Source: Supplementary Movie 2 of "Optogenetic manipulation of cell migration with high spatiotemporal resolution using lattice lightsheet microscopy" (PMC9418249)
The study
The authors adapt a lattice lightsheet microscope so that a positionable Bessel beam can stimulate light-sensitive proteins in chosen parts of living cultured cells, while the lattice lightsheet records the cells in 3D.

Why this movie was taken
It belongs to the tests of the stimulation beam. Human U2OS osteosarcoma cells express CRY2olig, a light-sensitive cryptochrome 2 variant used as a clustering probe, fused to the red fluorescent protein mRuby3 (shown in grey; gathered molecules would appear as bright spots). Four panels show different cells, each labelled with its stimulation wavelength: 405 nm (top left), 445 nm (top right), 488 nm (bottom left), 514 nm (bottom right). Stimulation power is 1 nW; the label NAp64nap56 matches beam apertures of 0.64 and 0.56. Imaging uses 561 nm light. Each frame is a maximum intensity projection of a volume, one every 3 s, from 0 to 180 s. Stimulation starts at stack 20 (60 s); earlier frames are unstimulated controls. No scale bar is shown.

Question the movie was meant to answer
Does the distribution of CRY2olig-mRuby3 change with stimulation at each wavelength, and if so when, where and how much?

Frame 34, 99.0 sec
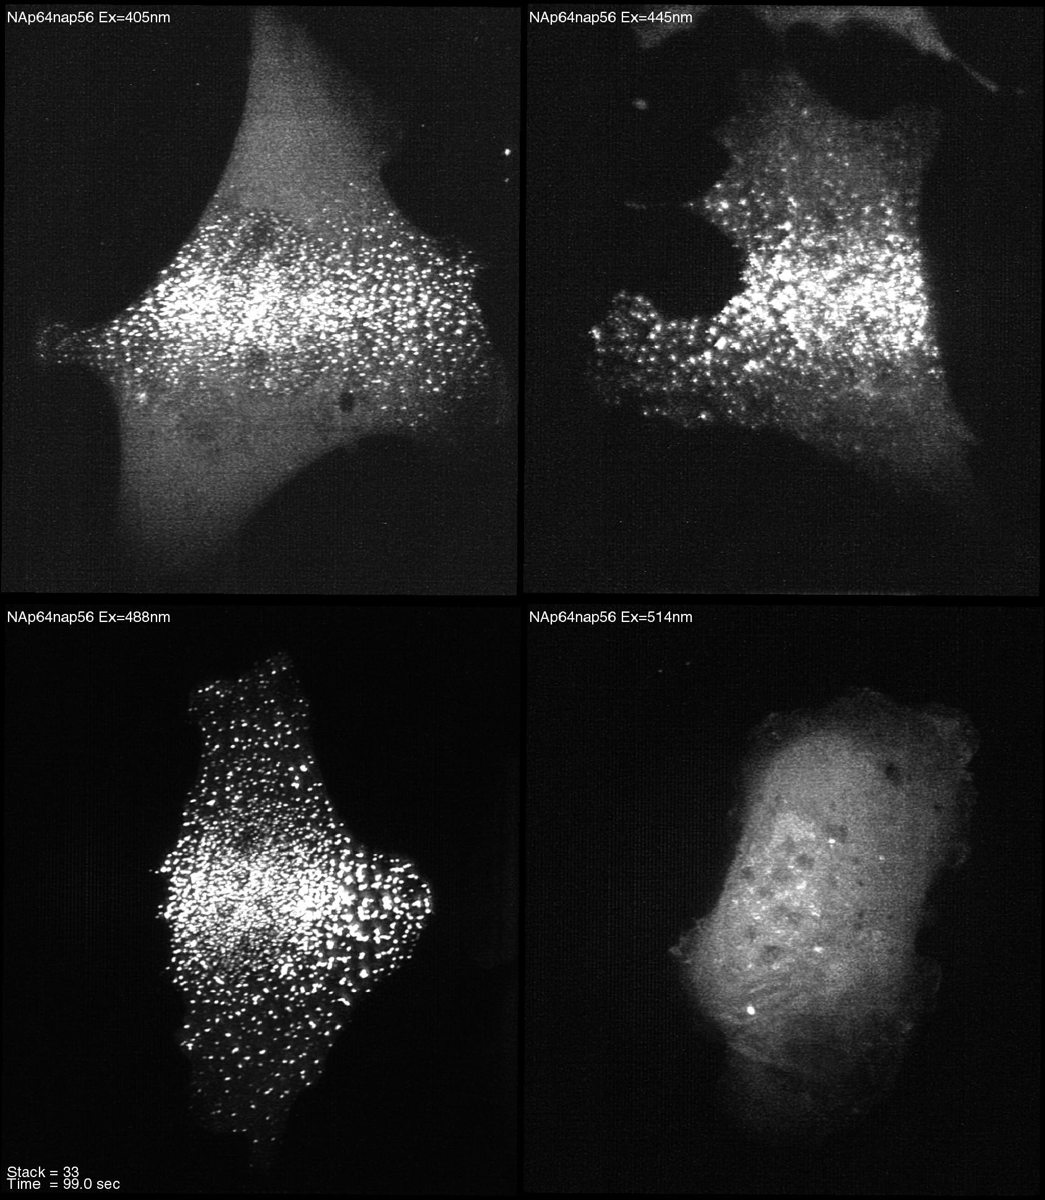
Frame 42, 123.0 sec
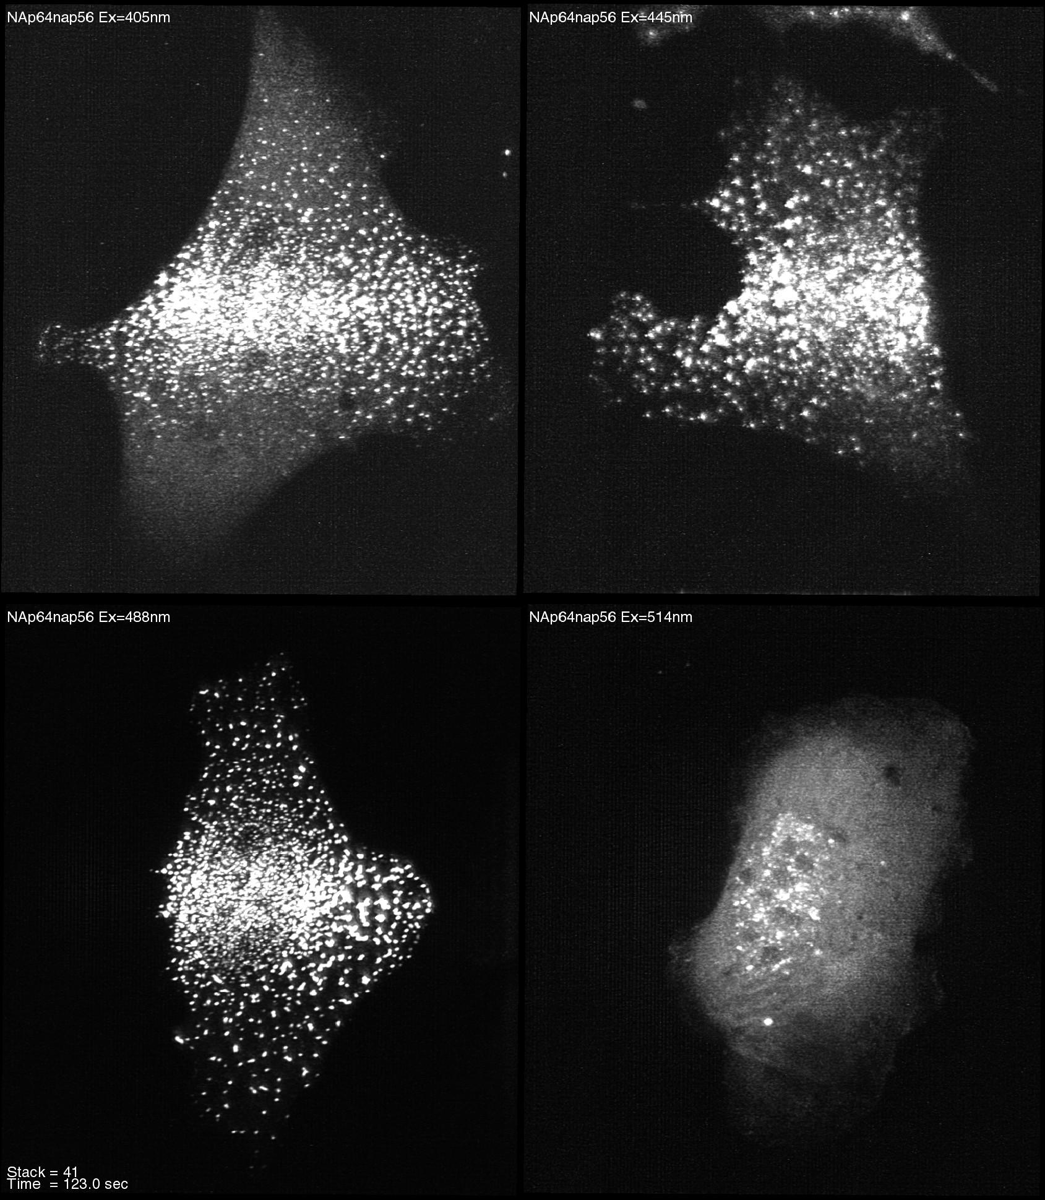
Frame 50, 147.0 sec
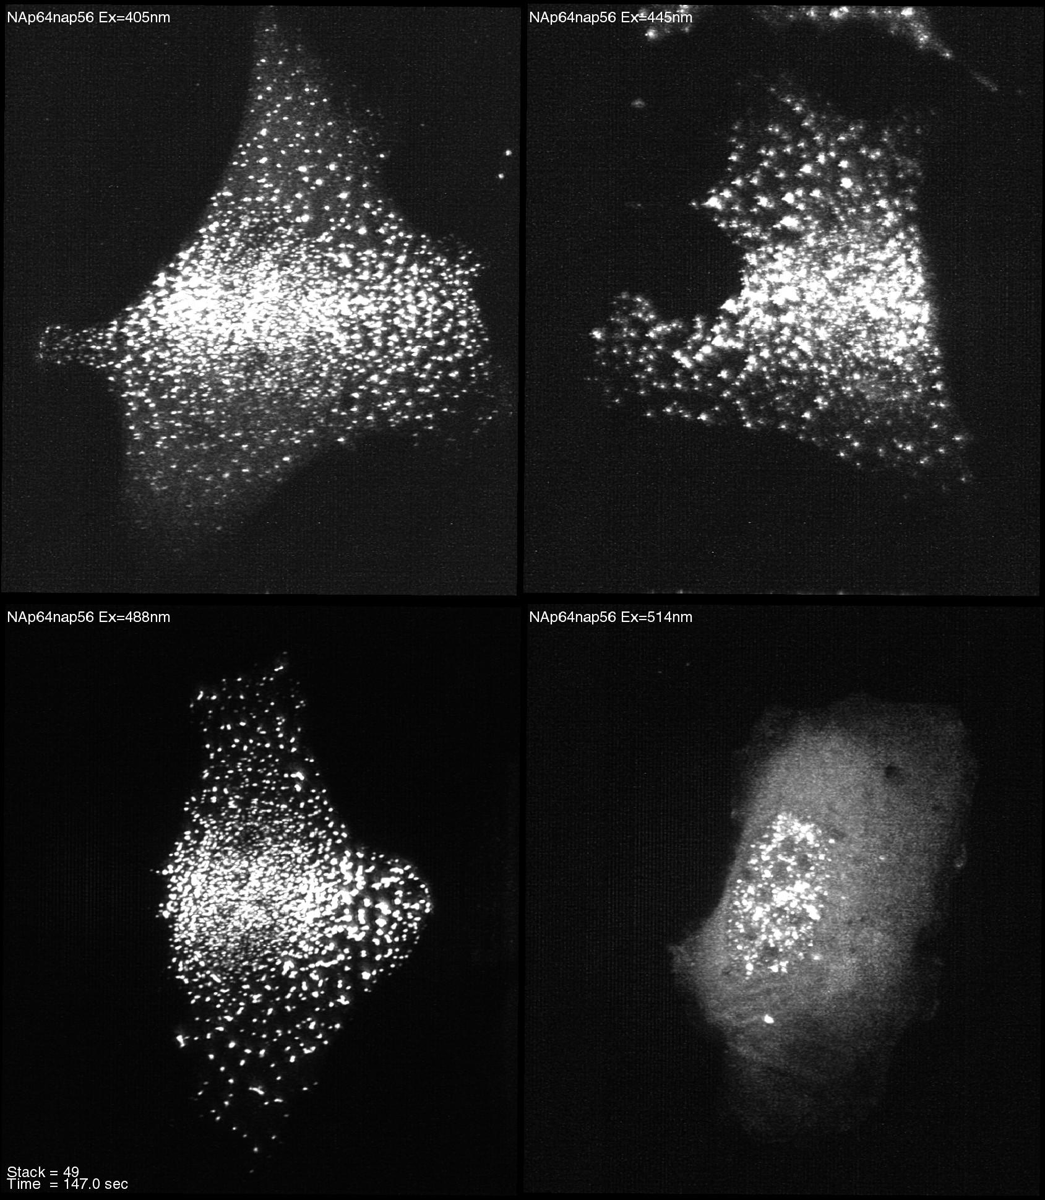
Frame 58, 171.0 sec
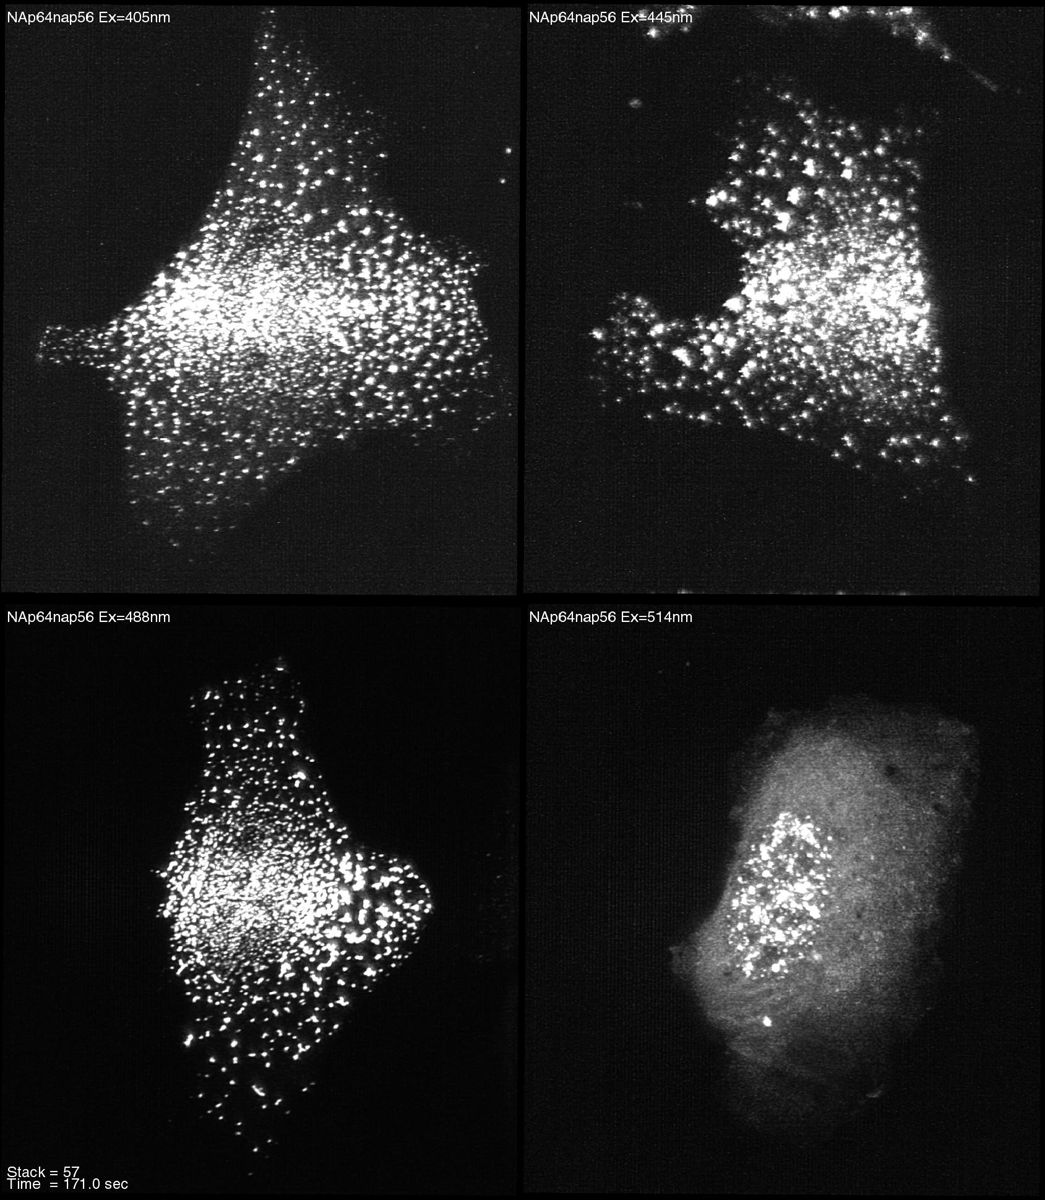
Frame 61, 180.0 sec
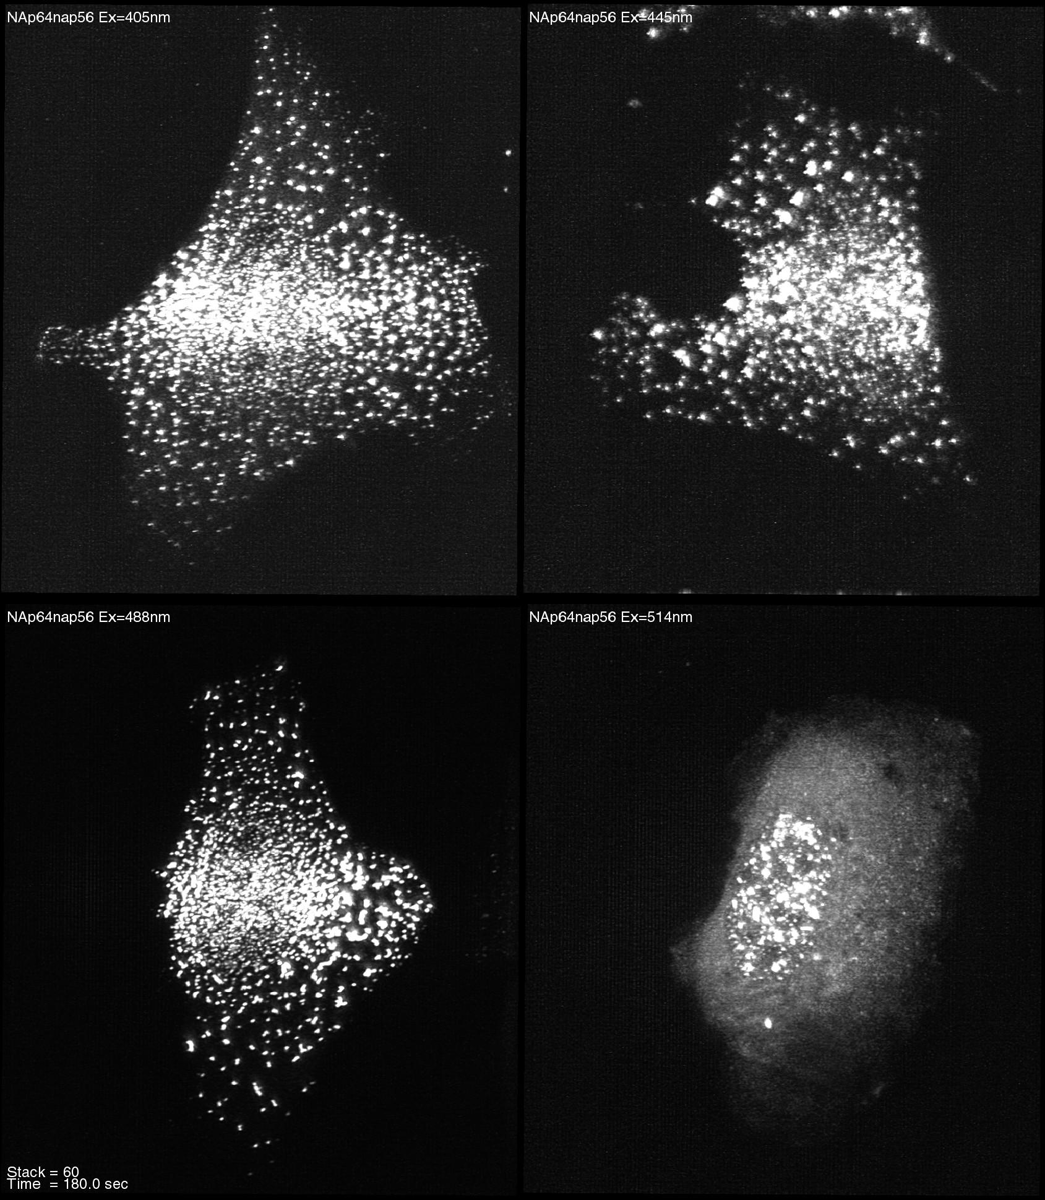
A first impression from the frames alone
Slow activation fills a whole compartment; fast activation gives a band. Seen: in the 405, 445 and 488 nm cells the first clusters form a band that ignores the nuclear outline. In the weakly responding 514 nm cell, clusters appear about 30 s after stimulation starts and fill the whole nucleus with no band. Inference: when assembly is faster than mixing, the pattern records the beam. When activation is slow, activated CRY2olig probably mixes through the nucleus before reaching threshold, so the pattern records the compartment. If so, weaker light could reduce spatial precision, which matters for anyone lowering the dose to protect cells. A 514 nm beam that happened to cover the whole nucleus is an alternative.

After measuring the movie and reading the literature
Weak light clusters a nucleus, not a band
In the one cell given 514 nm light, the protein clustered slowly throughout the nucleus although the light-induced stripe crossed nucleus and cytoplasm equally; easier clustering in the nucleus plus mixing inside it would explain this, but neither cause was tested.

What could not be tested comes first: diffusion was not measured, dose was not stepped in one cell, no beam was placed off the nucleus, and each condition is one cell. The pattern is seen; its cause is inferred.

Strong clusters that fill, and are largely confined to, the nucleus appear in 1 of 7 cells measured, the 514 nm cell. Nuclear clusters become measurable 24-42 s after stimulation starts; the cytoplasm responds later and weakly. Nuclear objects end up spread by row as evenly as the nucleus itself. The 405, 445 and 488 nm cells are much more beam-centred at the same stage.

Two parts of the description need correcting. The 514 nm cell does have a band: from the first stimulated frame a diffuse stripe crosses nucleus and cytoplasm alike, reaching about +17%, absent before stimulation. Clusters begin first at that row. This argues against a beam that evenly covered the nucleus. And bands elsewhere do not ignore the nucleus: it leads cytoplasm in 5 of 7 cells and ties in 2.

I favour a lower nuclear threshold combined with mixing inside the nucleus, at about even odds. Since the stripe was equal in both compartments, mixing alone cannot explain nuclear filling; at equal projected brightness nuclear pixels mostly cluster more. Far nuclear rows brighten 3-9 s after the beam row, before clusters, as mixing predicts.

Several measurements count against this. The diffuse nuclear gradient stays about 3 to 1, whereas the model with assumed diffusion becomes nearly even. Onset takes as long to cross the nucleus at 514 nm as at 405 nm. The near/far ratio at 514 nm rises for a time. By the end, clustering in the beam rows is stronger in cytoplasm in 5 of 7 cells. Matched-brightness differences shrink in the brightest shared pixels.

The proposed rule, fast gives a band and slow gives a compartment, fails as stated. The 0.5 nW cell fills its nucleus first but keeps a beam gradient. Three cells with equal onset differ widely in sharpness, and the 2 nW cell is fast yet broad. The slow movie 5 cell stays local.

The source prints the 514 nm cell in Fig. S4 without comment in its legend and discusses diffusion broadening generally. The nearest paper opened, PMC5482817, already reports CRY2olig nuclear accumulation. What remains new is one cell showing stripe and nuclear outline together: a new case of known effects.

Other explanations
1. Nuclear preference alone (concentration, threshold or speckle-like sites), little mixing: about 30%. For: the evidence above; nuclear/cytoplasmic brightness 1.76 in the 514 nm cell, second highest of seven; published CRY2olig nuclear accumulation; the diffuse gradient persists. Against: delayed rise of far nuclear rows.
2. The 514 nm beam evenly covered the nucleus: about 8%. Against: stripe peaks mid-nucleus and falls off. Caveat: the stripe is fluorescence in the cell, not a beam measurement; sidelobes may widen the true dose.
3. Imaging (561 nm) or stray light: about 3%. Against: no clusters in 60 s of imaging; earliest onset at the beam row; authors report no 561 nm activation.
4. Other, about 9%, including an optical origin for the stripe (direct 514 nm excitation of mRuby3). For: step onset, stable plateau. Against as the whole signal: delayed nuclear spread and 3-5% early loss in far cytoplasm. It would still mark the beam.
The general rule 'slow fills a compartment, fast gives a band' is not supported. 405 nm, 445 nm and 0.5 nW reach the first level together (6 s) yet give near/far ratios of 24, 4.6 and 2.7; 2 nW starts at once and gives 2.75. Movie 5 is slow yet local.

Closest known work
Nearest: PMC5482817 (passages opened). Same: CRY2olig clusters in nucleus and cytoplasm of HeLa cells, with exceptional accumulation at speckle-like nuclear sites, and assembly depends on concentration. Differs: no narrow beam near threshold in the passages read.
PMC9418249 (source, passages and figures opened). Same cells; reports diffusion broadening and delay with distance. Differs: no compartment comparison in what I read.
PMC5601944 (passages opened): concentration-dependent clustering at the plasma membrane; no nuclear or beam test in passages read.
PMC7735757 (passages opened): dimerizers designed for confined activation; different tool.
PMC4170572, PMC6023754, PMC5562165: could not be opened; nothing claimed from them.
Left as new: only the combination, in one cell, of a stripe crossing both compartments and clusters outlining the nucleus.

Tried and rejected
'No band': rejected. Even 514 nm coverage: disfavoured, not excluded without a beam measurement. Concentration alone: weakened by matched brightness, not settled, because these are projections. Slow versus fast as one ordering rule: rejected. Drift, duplicates, early saturation: not the cause. The first spot-profile attempt was dominated at 514 nm by pre-existing spots and replaced by nucleus-masked measures. My earlier draft called the seven measured cells possibly six: they are seven distinct cells, with the shared 1 nW 488 nm cell measured once.

